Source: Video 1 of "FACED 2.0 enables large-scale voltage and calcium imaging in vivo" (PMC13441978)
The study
The authors build a two-photon microscope with a megahertz line-scan rate and use it to film blood flow, neuronal voltage and calcium in the living mouse brain, and calcium in larval zebrafish brain.

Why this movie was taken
It is the blood-flow test in the superficial cortex (50 µm depth) of an awake, head-fixed mouse. Rhodamine B-dextran, injected retro-orbitally, labels the blood plasma (bright); blood cells are unlabelled, and their motion is tracked to measure flow. It shows one imaging plane, 1,111 × 1,000 µm, tiled from eight side-by-side strips, so vertical seams between strips come from the imaging. Strip edges are also more dimly lit. Title cards are included. First half: images binned every 4 frames; second half: the raw sequence, 5.3 ms per frame. Saved at 15 fps, so much slower than real time. The printed clock is in ms (2491.0 in the last frame); whether it restarts for the second half is not stated. Scale bar 100 µm.

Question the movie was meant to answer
Can moving blood cells be followed in individual vessels across this field, and how does flow compare between vessels and over time?

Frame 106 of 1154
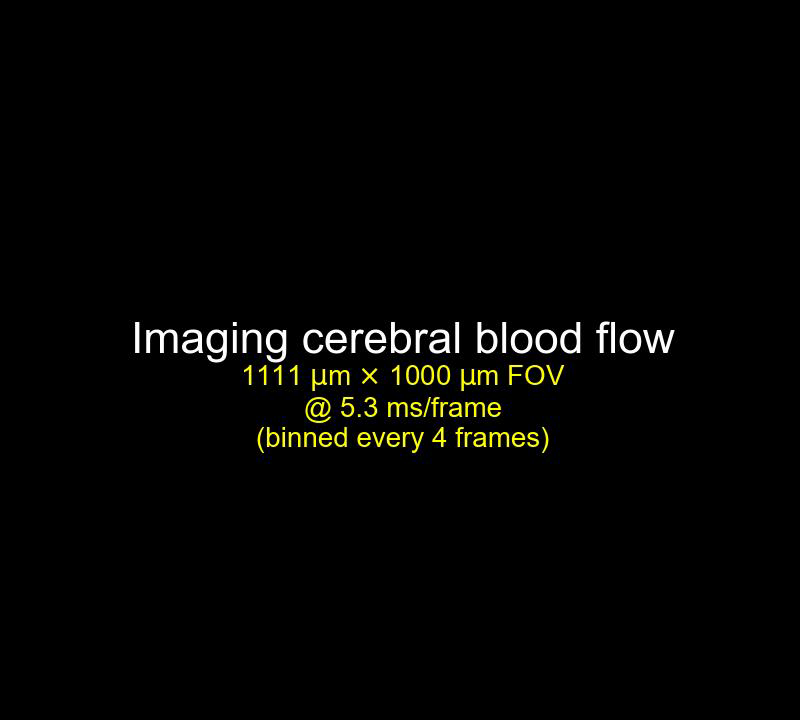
The system is the blood supply of the superficial cortex in an awake mouse. From other work, pial arteries on the brain surface send arterioles down into the tissue, these feed a mesh of capillaries about as wide as a single red cell, and venules return the blood to the surface. Smooth muscle around arterioles, and pericytes on capillaries, adjust vessel diameter and so resistance, while heartbeat and local neuronal activity change the flow from moment to moment. The dextran is too large to cross an intact blood–brain barrier readily and is excluded from blood cells, so rhodamine B should fill the plasma and each passing cell should appear as a moving shadow. Those shadows are mostly red cells, the oxygen carriers, so their speed and spacing report delivery vessel by vessel.

The experiment asks whether cells can be followed in many vessels at once. Capillary red cells typically move at about 1 mm/s or less, roughly 5 µm per raw 5.3 ms frame but about 20 µm across a four-frame bin; faster arteriolar cells will probably smear in this binned half.

The frame is only the title card for that half, so no vessel or cell is visible and the state of flow cannot yet be judged.

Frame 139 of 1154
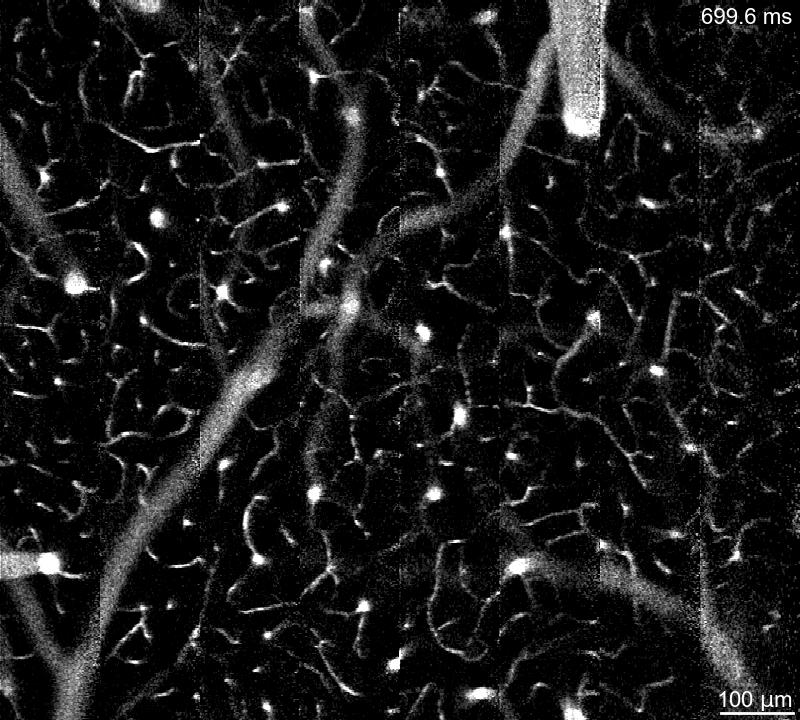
Plasma fills a continuous blood supply around the brain tissue, and blood cells are visibly moving through the thinnest vessels. Rhodamine B outlines winding capillaries, linked to vessels tens of micrometres wide. Several compact bright spots are probably arterioles or venules running steeply through the plane, so that we look down a column of plasma. The blunt, very bright end of the broadest vessel may be where it turns out of the plane.

The branch below the central junction looks beaded because unlabelled cells are separated by plasma: in its lower limb the dark gaps advance up to the branch point at roughly 0.2–0.3 mm/s. Not every capillary is so lively. In the U-shaped capillary beside the compact end of the lower-right vessel, the gaps hardly move, under about 0.05 mm/s, so red cells are nearly stalled there while neighbours keep flowing. The wide vessels look evenly filled; many cells overlap there, and fast ones blur within a 21 ms bin.

Over about 0.7 s no vessel visibly changes diameter or loses its plasma signal, so these differences between capillaries come from cell speed and spacing, not from visible calibre.

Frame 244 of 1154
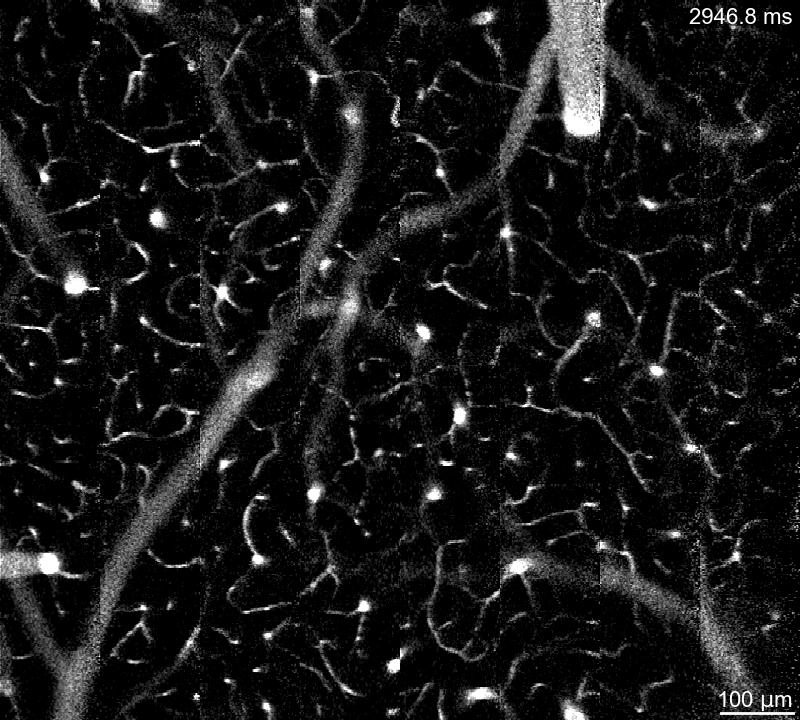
Flow switches on and off in single capillaries while the wide vessels keep their calibre. In the U-shaped capillary beside the compact end of the lower-right vessel, red cells crawl until about 1.0 s and then run at roughly 0.4–0.5 mm/s. Both limbs leading to its shared outlet start together, so an obstruction downstream probably cleared.

Other capillaries are slowed by large dark bodies. One crosses the capillary loop beside the broad diagonal vessel between about 1.7 and 1.9 s, some 20–30 µm long, with a plasma-bright stretch ahead of it. Another passes the fork of the Y-shaped capillary right of the central junction at about 1.7–2.1 s; cells in the upper arm crawl from 0.7 s and speed up as the body moves on into the lower arm. A slow white cell with red cells queued behind it is the likely cause, although a tight red-cell train could look similar.

The short curved capillary beside the broad diagonal vessel stays bright, yet narrow gaps cross it steadily at about 0.6 mm/s, so it carries cells too. These 2.25 s are less than a quarter of a 0.1 Hz vasomotion cycle known from other work, so slower changes in tone remain untested.

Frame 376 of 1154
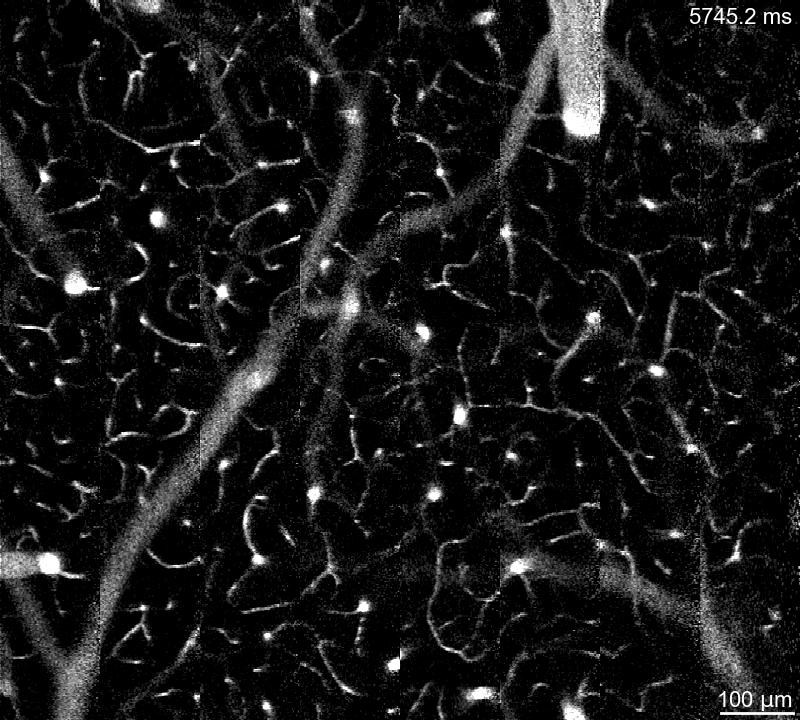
Individual capillaries stop while their neighbours keep flowing. In the Y-shaped capillary right of the central junction, a dark body arrives at the fork at about 4.0 s, lodges just beyond it in the lower arm by about 4.3 s and stays, leaving a gap of about 20 µm. It looks like a white cell stuck at a branch, though no label identifies it. The upper arm, whose cells crawled from about 3.4 s, is then released, so blood probably takes that route instead.

Beside the middle of the broad diagonal vessel, a capillary's bright and dark stretches freeze at about 4.0 s: its flow has stopped. A fine capillary near the lower centre slows almost to a halt from about 5.0 s. In other work, stalls of a few seconds occur even in healthy mice and lower capillary oxygen (PMC12340613).

In the loop beside the diagonal vessel, another plasma-bright stretch and dark body pass at about 3.0–3.2 s. Cells keep streaming through the beaded branch below the central junction, so its smoother moments are plasma between trains. The wide vessels hold their calibre, so these local stops need no change in supply-vessel diameter.

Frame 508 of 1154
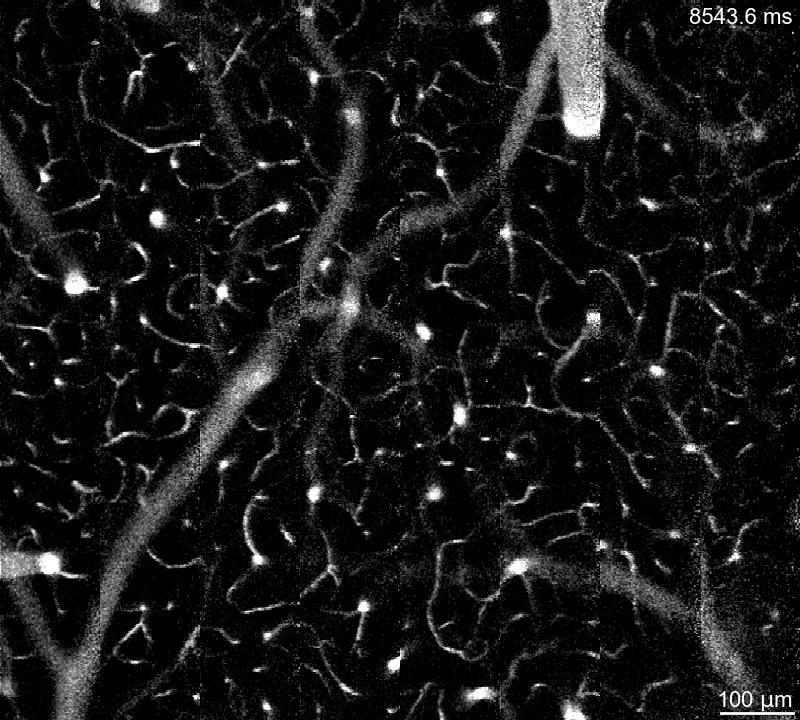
Stalled capillaries restart one by one, each on its own schedule. The capillary beside the middle of the broad diagonal vessel stays frozen until about 7.1 s, then its plasma and cells clear and flow resumes: a stop of roughly 3 s. The fine capillary near the lower centre moves again from about 6.1 s. To the right of the broad blunt-ended vessel, a dark body holds its place in a thin descending capillary until about 7 s and is gone by 7.5 s. Such staggered timing fits local plugs giving way, probably slow white cells, and not a general fall in supply.

The Y-shaped capillary right of the central junction does not recover. Its dark gap sits at the same point just beyond the fork throughout, with plasma on both sides. Above the branch from the blunt-ended vessel, a short capillary is crossed near 6.0 s by another dark body with bright plasma ahead of it.

The fine capillary crossing just below the central junction keeps its average brightness, so its coming and going from image to image is noise and passing cells. Wide vessels keep their calibre over about 8.5 s, most of a 0.1 Hz vasomotion cycle, so strong slow oscillation in them looks unlikely.

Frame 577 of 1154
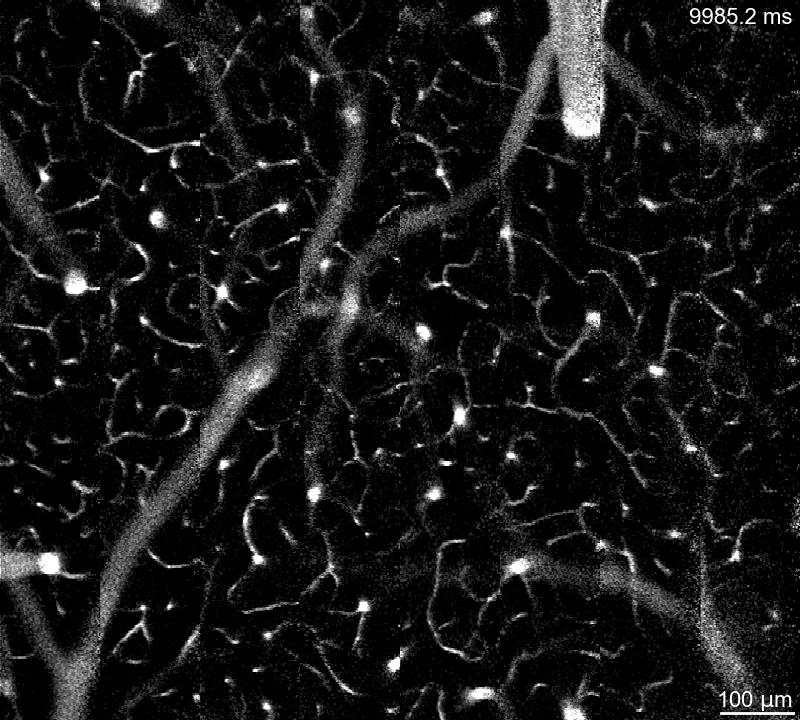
The plug in the Y-shaped capillary right of the central junction is still in place at the end of this half, having blocked that arm for more than 5 s. Its gap has not moved and is now about 30 µm long, perhaps because cells have gathered against it. Stalls this long are known from other work and are often blamed on white cells gripping the wall (PMC8962364); here the cell type is a guess.

The capillary loop beside the broad diagonal vessel receives a plasma-bright stretch at about 9.8 s, with a dark body behind it that is crossing the loop in the last images. This explains the loop's brighter, rounder look near the end: its filling changes, not its path.

The diagonal vessel measures about 31 µm across throughout, and other wide vessels also hold their calibre. Nearly 10 s have passed, about one 0.1 Hz cycle, without convincing vasomotion. Plasma signal falls slowly across the whole field, by roughly 15% since the first second; bleaching or an instrumental drift could do this, and it does not report flow. Capillary flow is therefore changing vessel by vessel, under a supply network of steady calibre.

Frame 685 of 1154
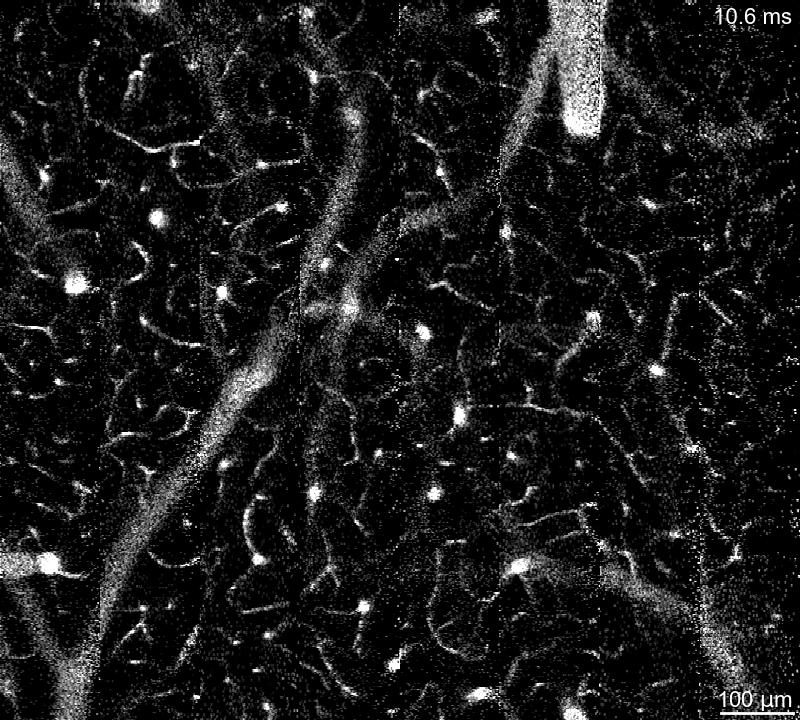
The same circulation is now sampled quickly enough for individual red cells to be followed in slower capillaries. At a typical 1 mm/s, a red cell advances about 5 µm per 5.3 ms image, roughly its own width, so its shadow could be matched from one image to the next. Cells moving at several mm/s in wider vessels would still jump tens of micrometres.

The clock has restarted, and the moment is the same as at the start of the binned half: this is the same blood shown again, unbinned. The differences from the last image are therefore a step back of nearly 10 s. The Y-shaped capillary right of the central junction, plugged at the end of the binned half, is open again, because its plug has not yet arrived.

Plasma fills the main branches at similar calibre. Capillaries look broken, but with about a quarter of the light per image, a gap in one image could be photon noise. Only gaps that advance along a vessel reveal cells, so one image cannot yet give direction or speed.

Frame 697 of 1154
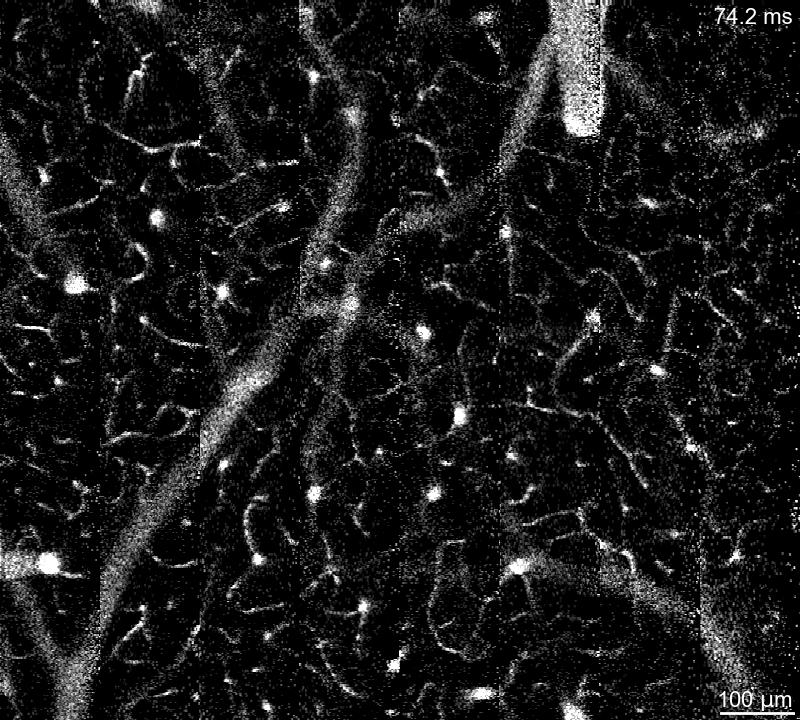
Red cells are carried along the capillaries, and their shadows can be followed even over these 64 ms. In the beaded branch descending from below the central junction, dark gaps between bright plasma beads move up toward the branch point at roughly 0.2–0.3 mm/s, covering about 15 µm. In the short curved capillary beside the broad diagonal vessel, narrow gaps run toward the compact bright spot at its lower end at about 0.6 mm/s, some 40 µm in the same time. So the brighter vessel is not an empty one: it carries cells faster, with more plasma signal between them.

A single image is still too noisy to trust. The cells emerge because the same gap reappears a little farther along in successive images, and across many tracked capillaries such shifts agree with one direction per vessel.

Wide vessels hold their calibre, and no cell can be matched in them at this sampling. From other work, an awake mouse's heartbeat lasts roughly 80–120 ms, so this is less than one cycle and cannot show whether flow pulses.

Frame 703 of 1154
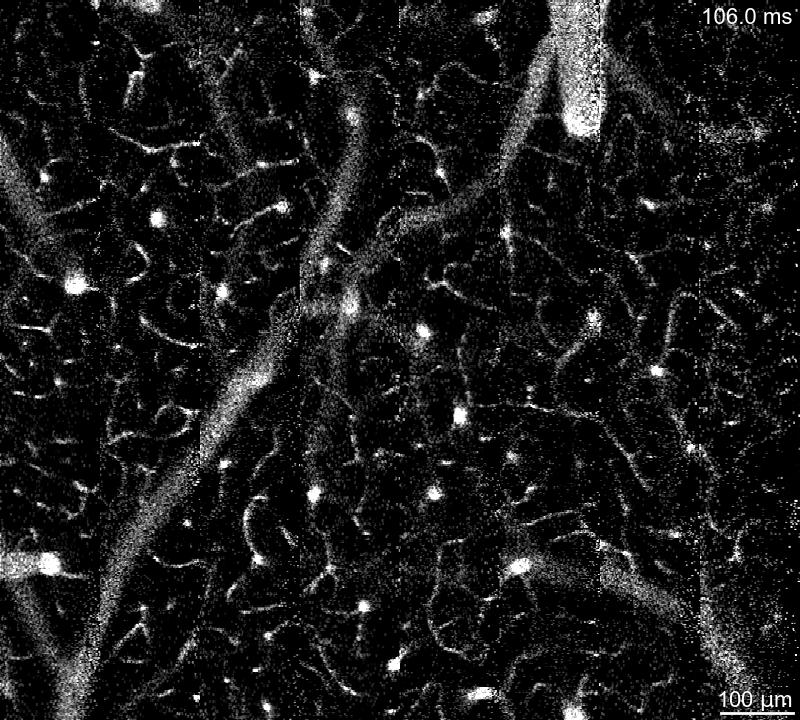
Blood cells keep moving steadily through the same network over these 32 ms. At the speeds seen in the last images, a gap in the beaded branch below the central junction advances only about 8 µm, roughly one cell width, while one in the short curved capillary beside the broad diagonal vessel covers about 20 µm. Shadows in most of the tracked capillaries shift along their vessel in this way.

The U-shaped capillary beside the compact end of the lower-right vessel is different. Its bright and dark segments stay almost where they were, so red cells there are nearly at rest. Neighbouring capillaries flow, which points to a local obstruction and not to low supply pressure.

Fine capillaries that seem to appear or fade from one image to the next do so with few photons per image, so such flicker over 5–10 ms cannot be read as vessels opening, closing or moving. Wide vessels show no convincing change in calibre.

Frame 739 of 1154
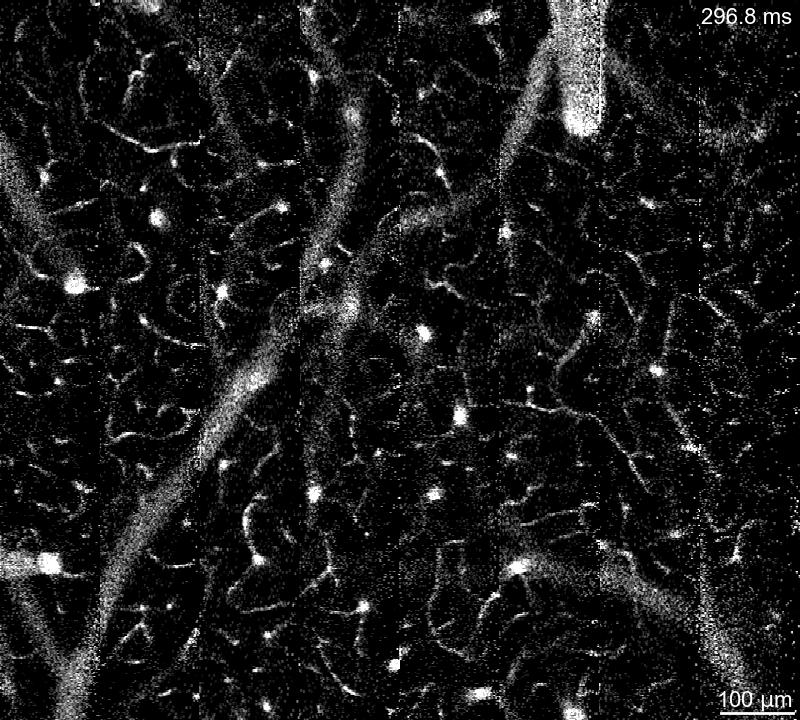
Capillary flow stays very uneven: most capillaries carry cells steadily while a few hardly move. In the lower limb of the beaded branch below the central junction, dark gaps march up to the branch point, where the upper limb's slower cells also arrive; blood from both limbs must leave by the third branch. The capillary right of the central compact spot carries its cells at about 0.13 mm/s, several times slower than the short curved capillary beside the diagonal vessel.

The U-shaped capillary beside the compact end of the lower-right vessel remains almost stalled, yet its outlet limb brightens strongly from about 250 ms. A plasma-rich stretch with few red cells has probably collected there, because nothing else in that neighbourhood brightens with it.

At the far left, in a capillary feeding a compact spot, long dark and bright stretches creep along at about 0.15 mm/s. Wide vessels show no convincing change in calibre over about two heartbeats.

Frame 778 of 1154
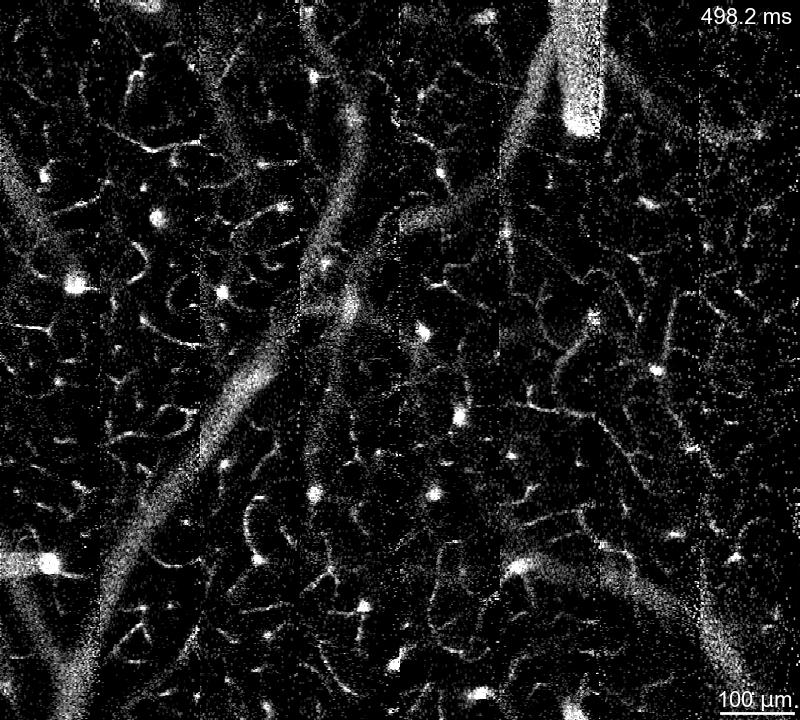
Long dark bodies enter several capillaries, and blood behind and ahead of them moves slowly. In the capillary curving away from the lower part of the broad diagonal vessel, one enters at about 300 ms and creeps toward that vessel at about 0.15 mm/s. At the far left, another fills most of the capillary feeding a compact spot from about 350 ms, so this vessel dims as its plasma is displaced. White cells with red cells crowded behind them are the likeliest reading, although dense red-cell trains could look alike.

Elsewhere cells stream on. In the upper limb of the beaded far-right capillary, a dark stretch travels down from the compact spot at about 0.8 mm/s, following a plasma-bright stretch near 330 ms. This is a plasma gap and its following cells passing through.

The outlet limb beside the compact end of the lower-right vessel keeps a plasma-bright filling for part of this time while its U-shaped capillary stays almost stalled. Wide vessels keep their calibre, so none of this needs a change in vessel tone.

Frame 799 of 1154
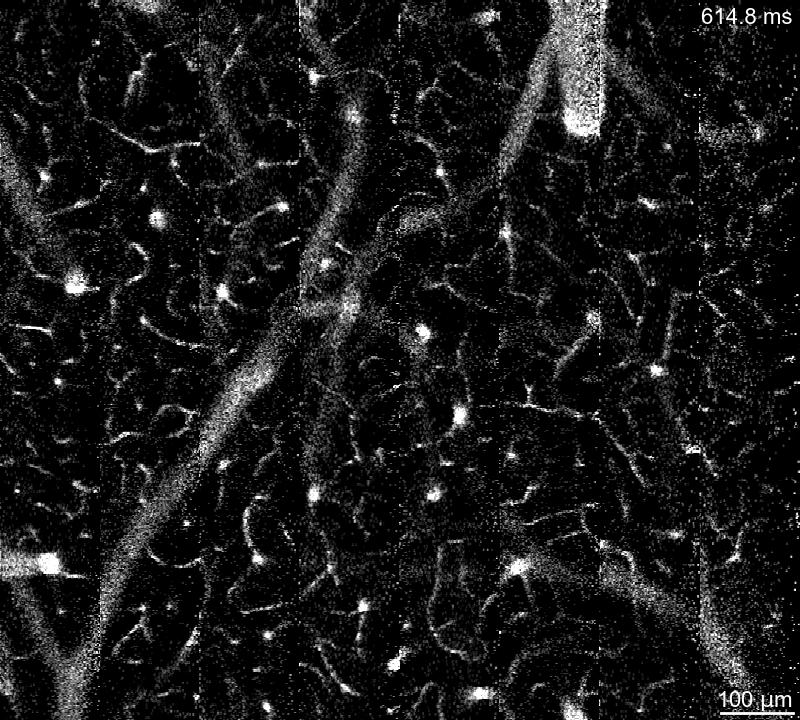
A large dark body keeps creeping through the capillary that curves away from the lower part of the broad diagonal vessel, moving toward that vessel at roughly 0.13–0.16 mm/s, well below the typical capillary speed here of about 0.4 mm/s. Its plasma-bright stretches shift with it, which is why one part of this capillary darkens while another brightens. At the far left, the dark body in the capillary feeding a compact spot has largely passed by the end.

The U-shaped capillary beside the compact end of the lower-right vessel is still almost stalled. Right of the central junction, one limb of a fine arch dims by roughly a fifth to a quarter; slow cells can be followed in that limb, so a denser train of cells probably explains it.

The branch linking the blunt-ended vessel to the central junction keeps its average brightness and calibre, and momentary thin or faint stretches in it are photon noise. This spans about one heartbeat, and no wide vessel shows a convincing pulse in width.

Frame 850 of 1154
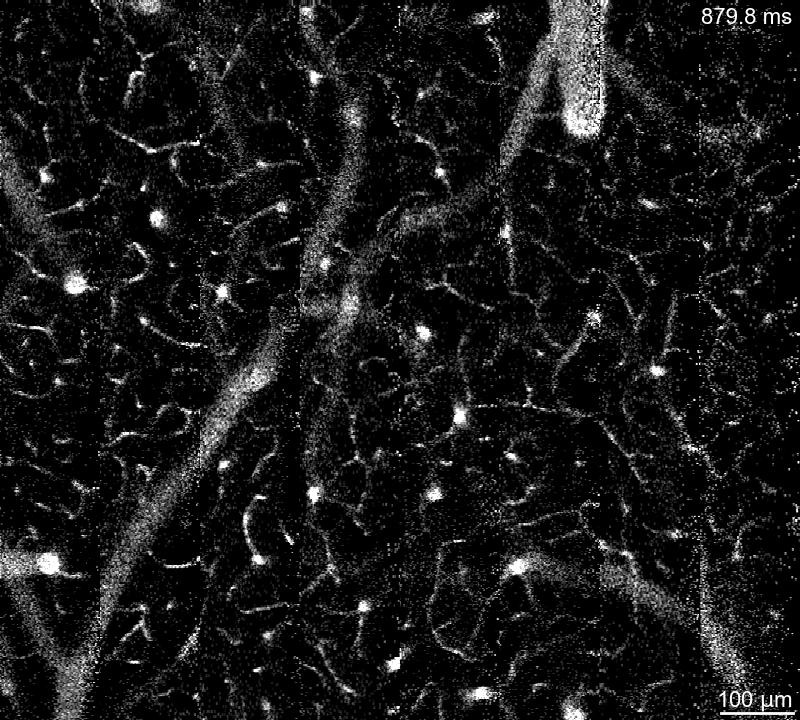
Flow slows in one capillary while its neighbours run on. In the upper arm of the Y-shaped capillary right of the central junction, cells travel away from the fork at about 0.4 mm/s at first; from about 700 ms their shadows become steep, widely spaced bands creeping at 0.1 mm/s or less. Nothing in the wide vessels changes at that moment, so the resistance has probably risen locally, upstream of the fork or within the arm.

The dark body in the capillary curving away from the lower part of the broad diagonal vessel continues toward that vessel and nears its end. The U-shaped capillary beside the compact end of the lower-right vessel is still almost stalled. Most other tracked capillaries keep their direction and speed, with red cells passing the short curved capillary at about 0.5–0.6 mm/s.

The branch between the blunt-ended vessel and the central junction is evenly filled throughout, with unchanged calibre, so its single-image breaks say nothing about supply.

